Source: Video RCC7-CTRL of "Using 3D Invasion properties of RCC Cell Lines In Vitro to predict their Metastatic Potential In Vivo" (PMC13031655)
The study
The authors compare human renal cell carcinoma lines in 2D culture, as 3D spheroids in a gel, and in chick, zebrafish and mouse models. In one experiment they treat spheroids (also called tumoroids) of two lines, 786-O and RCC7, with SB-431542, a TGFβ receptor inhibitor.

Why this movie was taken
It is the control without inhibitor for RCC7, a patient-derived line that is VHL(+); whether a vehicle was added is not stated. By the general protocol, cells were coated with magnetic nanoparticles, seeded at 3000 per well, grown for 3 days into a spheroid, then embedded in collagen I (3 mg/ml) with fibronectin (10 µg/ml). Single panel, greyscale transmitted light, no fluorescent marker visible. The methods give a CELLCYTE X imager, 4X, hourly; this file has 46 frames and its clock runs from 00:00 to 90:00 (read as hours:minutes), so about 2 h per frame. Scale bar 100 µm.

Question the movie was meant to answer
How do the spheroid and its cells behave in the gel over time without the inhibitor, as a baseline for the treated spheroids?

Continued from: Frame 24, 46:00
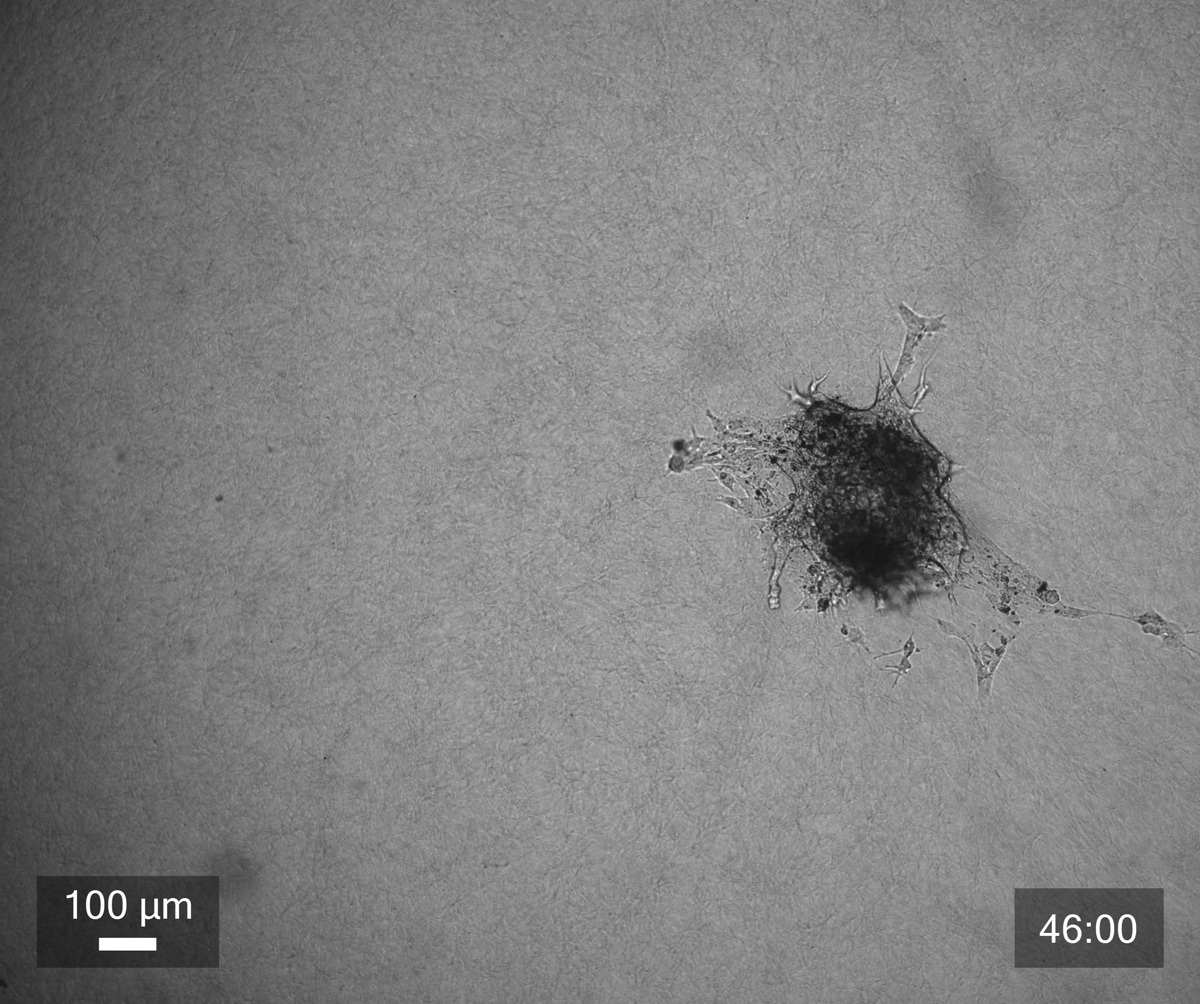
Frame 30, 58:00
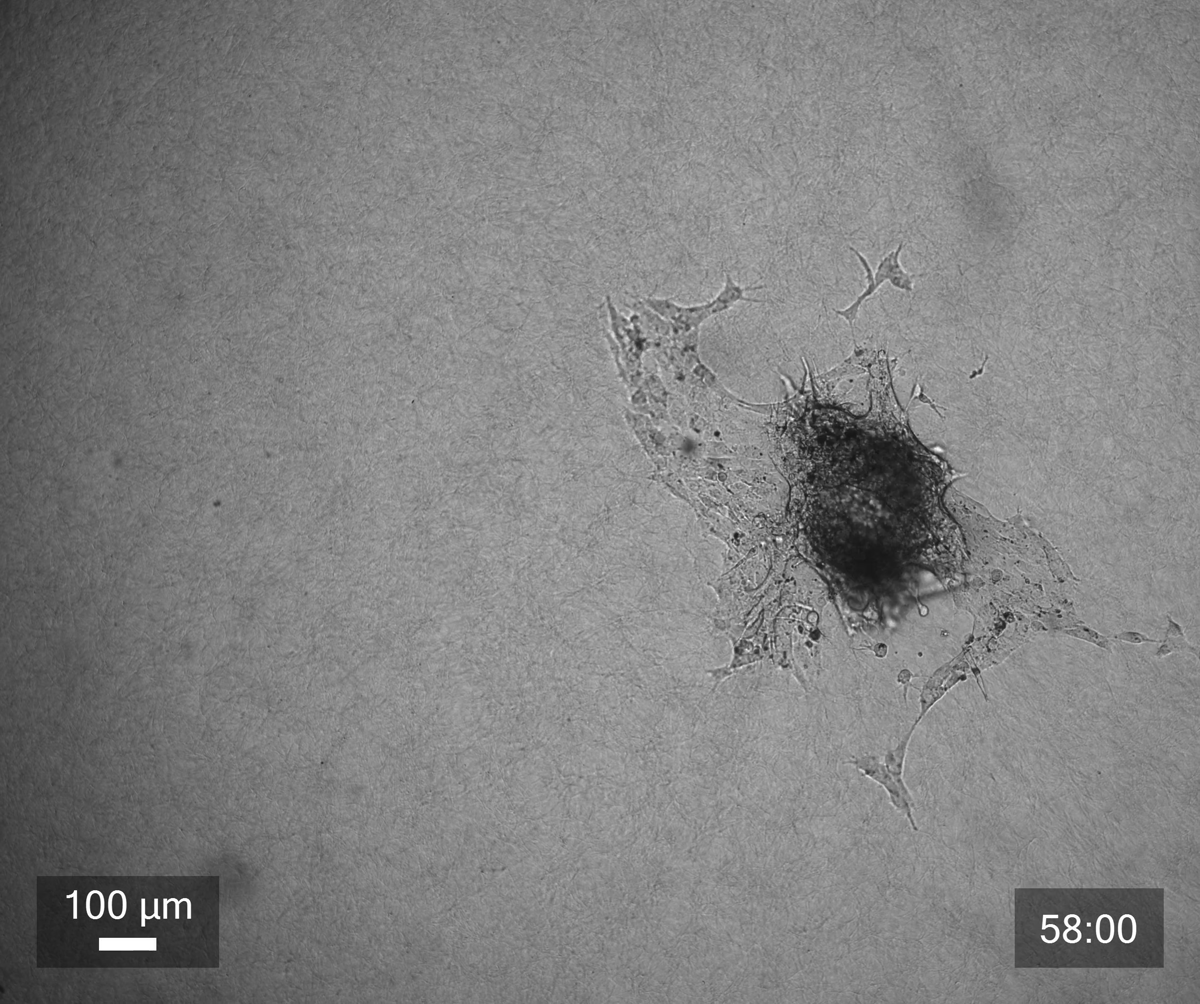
The tumoroid's invasion has become mainly collective spreading. Beside the finger-like lobe, the netted front has filled into a broad sheet of flattened, touching cells, reaching roughly 350–400 µm from the core against about 200 µm at 46:00. Its smooth concave edges suggest actomyosin tension between anchored points. The sheet lies nearly in one focal plane, so the cells may be following an interface in or beneath the gel rather than boring through it. Their front passed the dark clump, which now stays in place, so it is probably left-behind material. Lower on the same flank, thicker, forked cords also grow from the core, a second form of outgrowth.

Below the base, cells that stay linked to the sheet stretch into a strand whose tip, forked by 58:00, advances at about 20–25 µm/h. The sheet's tethered leaders fare differently: their tether snaps by 50:00, and a spindle cell reaches them again with a fine thread at 54:00. The branched cells opposite thinned their stalk and are now separate, while a lone cell beside the broad sheet at 52:00–54:00 seems reincorporated by 56:00. Junctions therefore remain reversible.

The core keeps its outline. Proliferation may also supply the sheets.

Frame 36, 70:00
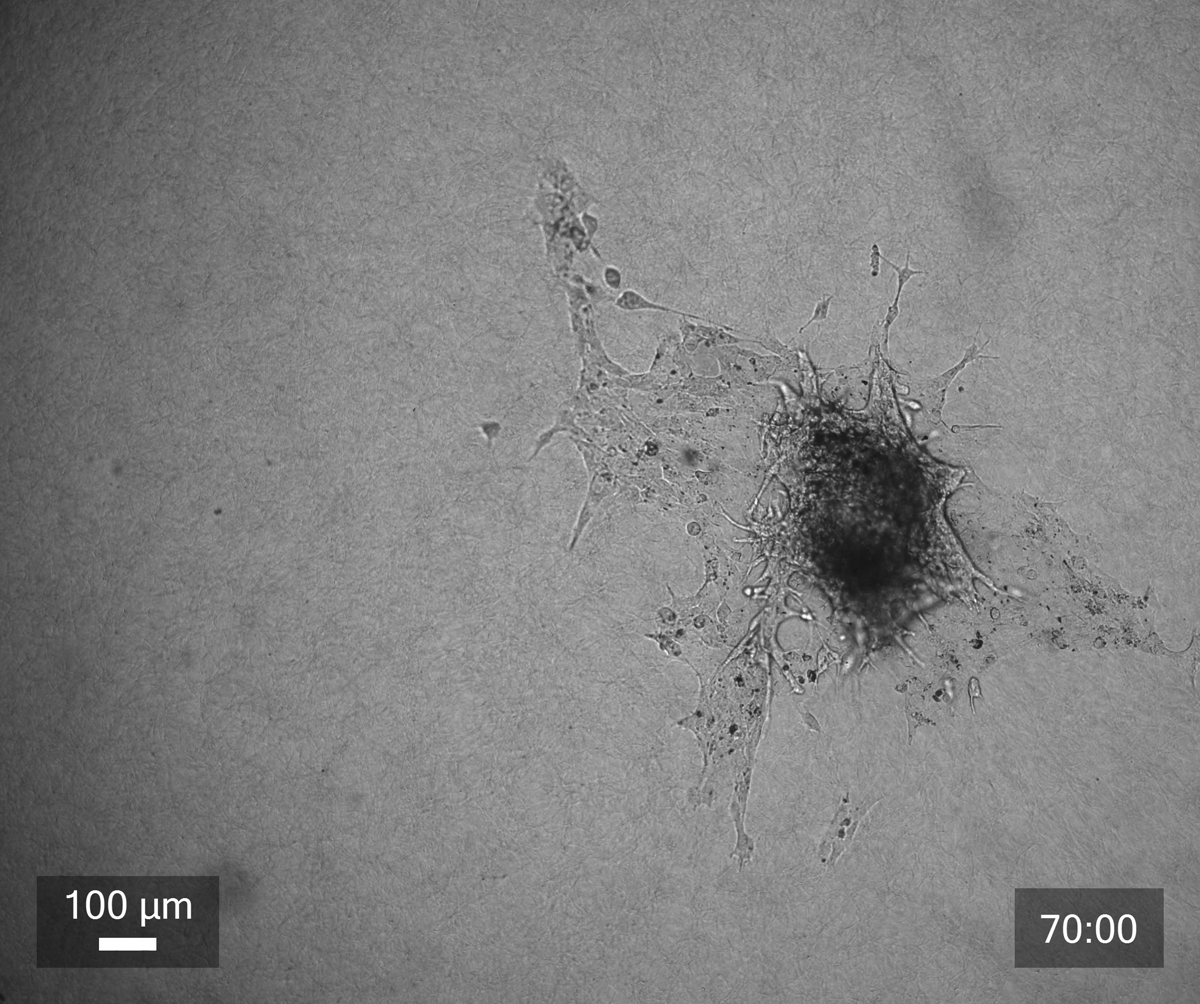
The tumoroid's invasion is now a network that repeatedly breaks and rejoins while its fronts advance. The broad sheet beside the finger-like lobe narrowed into strands, and its leading cluster came loose around 66:00 but was linked again by 70:00, about 550 µm from the core. A side arm bridged back to a spike on the core by 66:00, and most of the enclosed gap then filled with flattened cells, as expected if new contacts form wherever protrusions meet. On the same flank, the netted group drew out a strand at about 30 µm/h.

Not every lead keeps its course. Below the base, the forked leader detached by 60:00, paused until 64:00, then turned and crept sideways at roughly 20 µm/h, so it lost direction and followers but not motility. The strand behind it withdrew into scattered, granule-laden cells; failed traction, weak junctions or death are all possible. The neighbouring sheet looks thin and granular, from stretching or degeneration.

The core remains dark and does not shrink. Branching cords beside it thicken and multiply, and its margin bristles with short radial processes, suggesting continued recruitment of invading cells.

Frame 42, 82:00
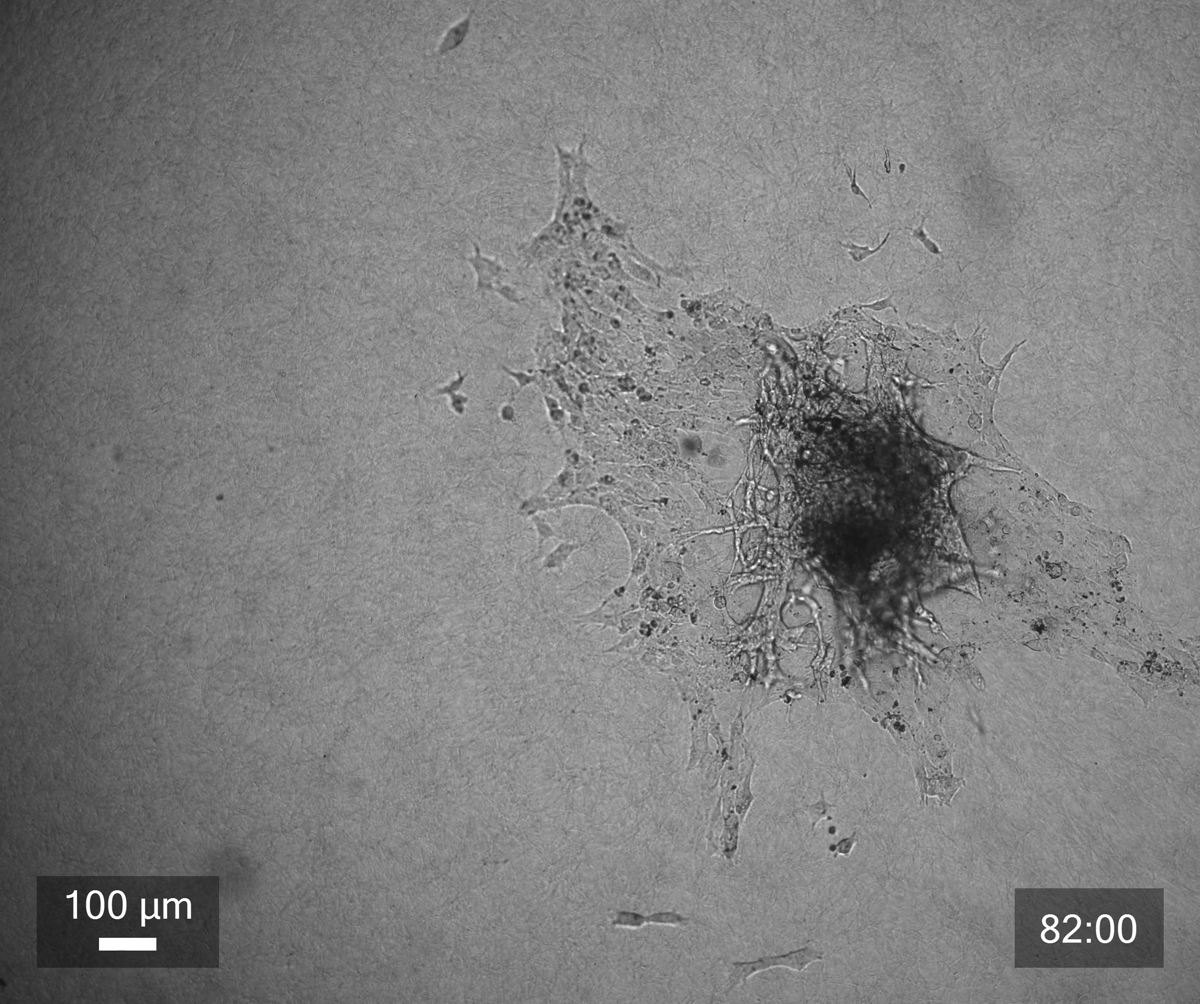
The tumoroid now invades in two modes at once: most cells knit into a nearly continuous skirt, while its tips release single cells. Beside the finger-like lobe, strands widen into a sheet that joins the netted group by 76:00. The concave free edge between them suggests contractile tension between anchored points.

A leader on the foremost strand parts from it around 78:00 at roughly 30 µm/h, and the tip behind recoils about 90 µm by 80:00, as expected when a pulled junction fails. That cell is now some 800 µm from the core. Beside the sheet, a lone cell is a smooth sphere at 74:00, a dumbbell at 76:00 and two separate cells by 78:00, so it very probably divided; a neighbour migrates in meanwhile.

The detached leader below the base turned outward again at about 25–30 µm/h until 78:00, leaving granular material behind. The netted group's tip also breaks off, as a two-bodied spindle, by 80:00. The granular neighbouring sheet has widened, making degeneration a less likely explanation. Branching cords now mesh around the core's flank, and a new strand extends from its base.

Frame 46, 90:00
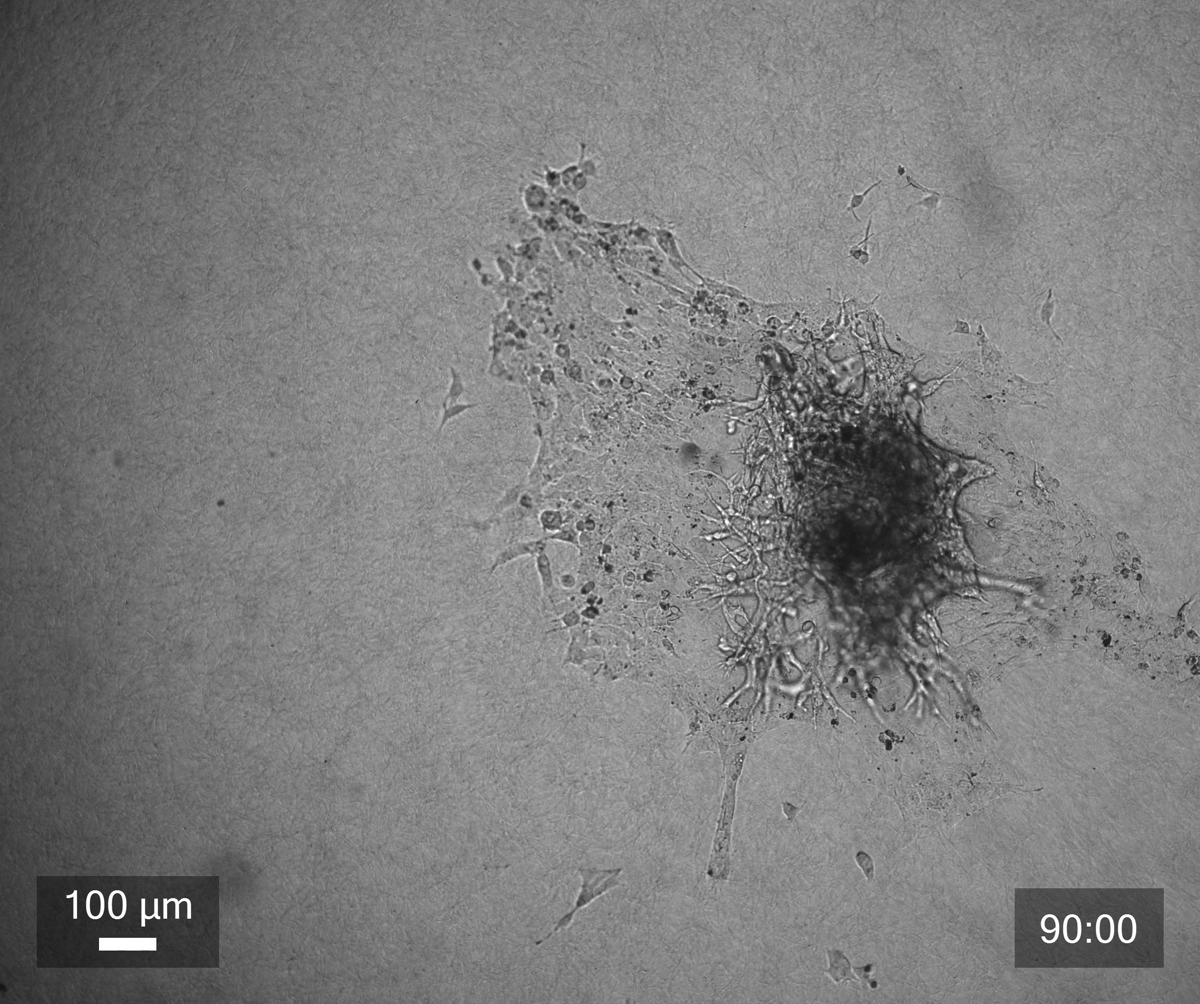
The tumoroid now invades in two forms: a flat sheet that mostly holds its ground, and thick branching sprouts from the core. Beside the finger-like lobe, cells bridge the sheet's large concave gap by 86:00 and then largely fill it, but the foremost prongs withdraw after 86:00, leaving rounded cells. Lost adhesion, mitotic rounding or death could explain this. The cords beside the core become antler-like radial branches, and a stout process extends about 100 µm from the opposite flank. These probably lie within the gel, above or below the sheet.

Junctions still break: the arched strand opposite fragments into single cells by 88:00, and the farthest scout leaves the field. Below the base, a tip cell separates around 86:00, then a slender strand reoccupies its place. The two-bodied spindle beyond it rounds into a tight cluster at 84:00 and re-spreads as one branched unit by 88:00; this could be two cells pulling together and does not show a division.

The core persists throughout, so invasion has not exhausted it. This is the uninhibited baseline; TGFβ's contribution can be judged only against treated spheroids.

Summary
RCC7 cells start as a cohesive, lobed tumoroid in collagen and fibronectin. Whether they stay or leave probably depends on the balance between cell–cell adhesion, actomyosin tension and integrin grip on matrix. Until about 16:00 cells mainly rearranged within the mass: buds rounded, bulges came and went, and notches filled. Thin protrusions appeared from 06:00–08:00 and mostly withdrew until 22:00. Meanwhile the tumoroid pulled on its gel: between 06:00 and 22:00 nearby collagen moved about 4 µm inward, so traction preceded invasion. Sustained invasion began at 22:00–24:00, as a pale cell that became a cohesive sheet at the base, and a strand beside the finger-like lobe that broke off by 32:00. By 46:00 cells were leaving on nearly all sides. Leaders moved at about 20–30 µm/h, while followers often stayed connected, broke away and rejoined. From 58:00 flattened cells formed broad sheets in nearly one plane, which merged into a wide skirt by 82:00 while single cells left the tips. By 90:00 some prongs had retracted, and thick branched sprouts surrounded a persistent dark core. Two escaped cells rounded and became two (44:00–46:00 and 74:00–78:00), so proliferation probably contributed.

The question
The movie answers the descriptive question clearly for this one spheroid: without inhibitor, RCC7 cells invade extensively after roughly a day's delay, mostly as connected sheets and strands, with some single cells. The frames at 00:00 and 10:00 show the cohesive stage, 22:00–34:00 the onset, 70:00 the network, and 90:00 the sheet, sprouts and dispersed cells. The study's general RCC7 movie shows similar sheets, cords and single cells, but already has invading cells by 11:00, so the delay varies. In the single SB-431542 movie cells also leave, from about 12:00–16:00, mostly singly or in short radial chains without a broad sheet; nearby gel moved inward about 3 µm between 06:00 and 46:00, against about 8 µm here. This suggests that TGFβ signalling may support traction and cohesion rather than being needed for departure, but one spheroid per condition, at different depths and with an unstated vehicle, cannot establish it. Transmitted light also does not resolve depth, viability or proliferation rate, and cells leave the field late.

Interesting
1. Cells seem to spread in two geometries: a flat sheet and, from about 50:00, thick branching cords near the core. This could mean crawling along an interface versus invading within the gel, with different adhesion or protease needs. Moderately sure; confocal stacks with labelled collagen, with and without an MMP inhibitor, would test it.

2. Invading groups break and reconnect repeatedly (32:00–46:00, 50:00–54:00, 66:00–70:00), suggesting reversible junctions and perhaps a partial epithelial–mesenchymal state. Fairly sure of the breakage and rejoining, though overlap at different depths could mimic some contacts; unsure of the state. Live cadherin reporters and E-cadherin, N-cadherin and vimentin staining would help.

3. Round, dark or granule-laden cells collect in the outer sheet by 90:00, where prongs retract. They could be dying, dividing, or carrying nanoparticles, which might themselves alter behaviour. Sure of the accumulation, unsure of the cause. Caspase-3/7 and phospho-histone H3 markers, iron staining and nanoparticle-free spheroids would separate these.

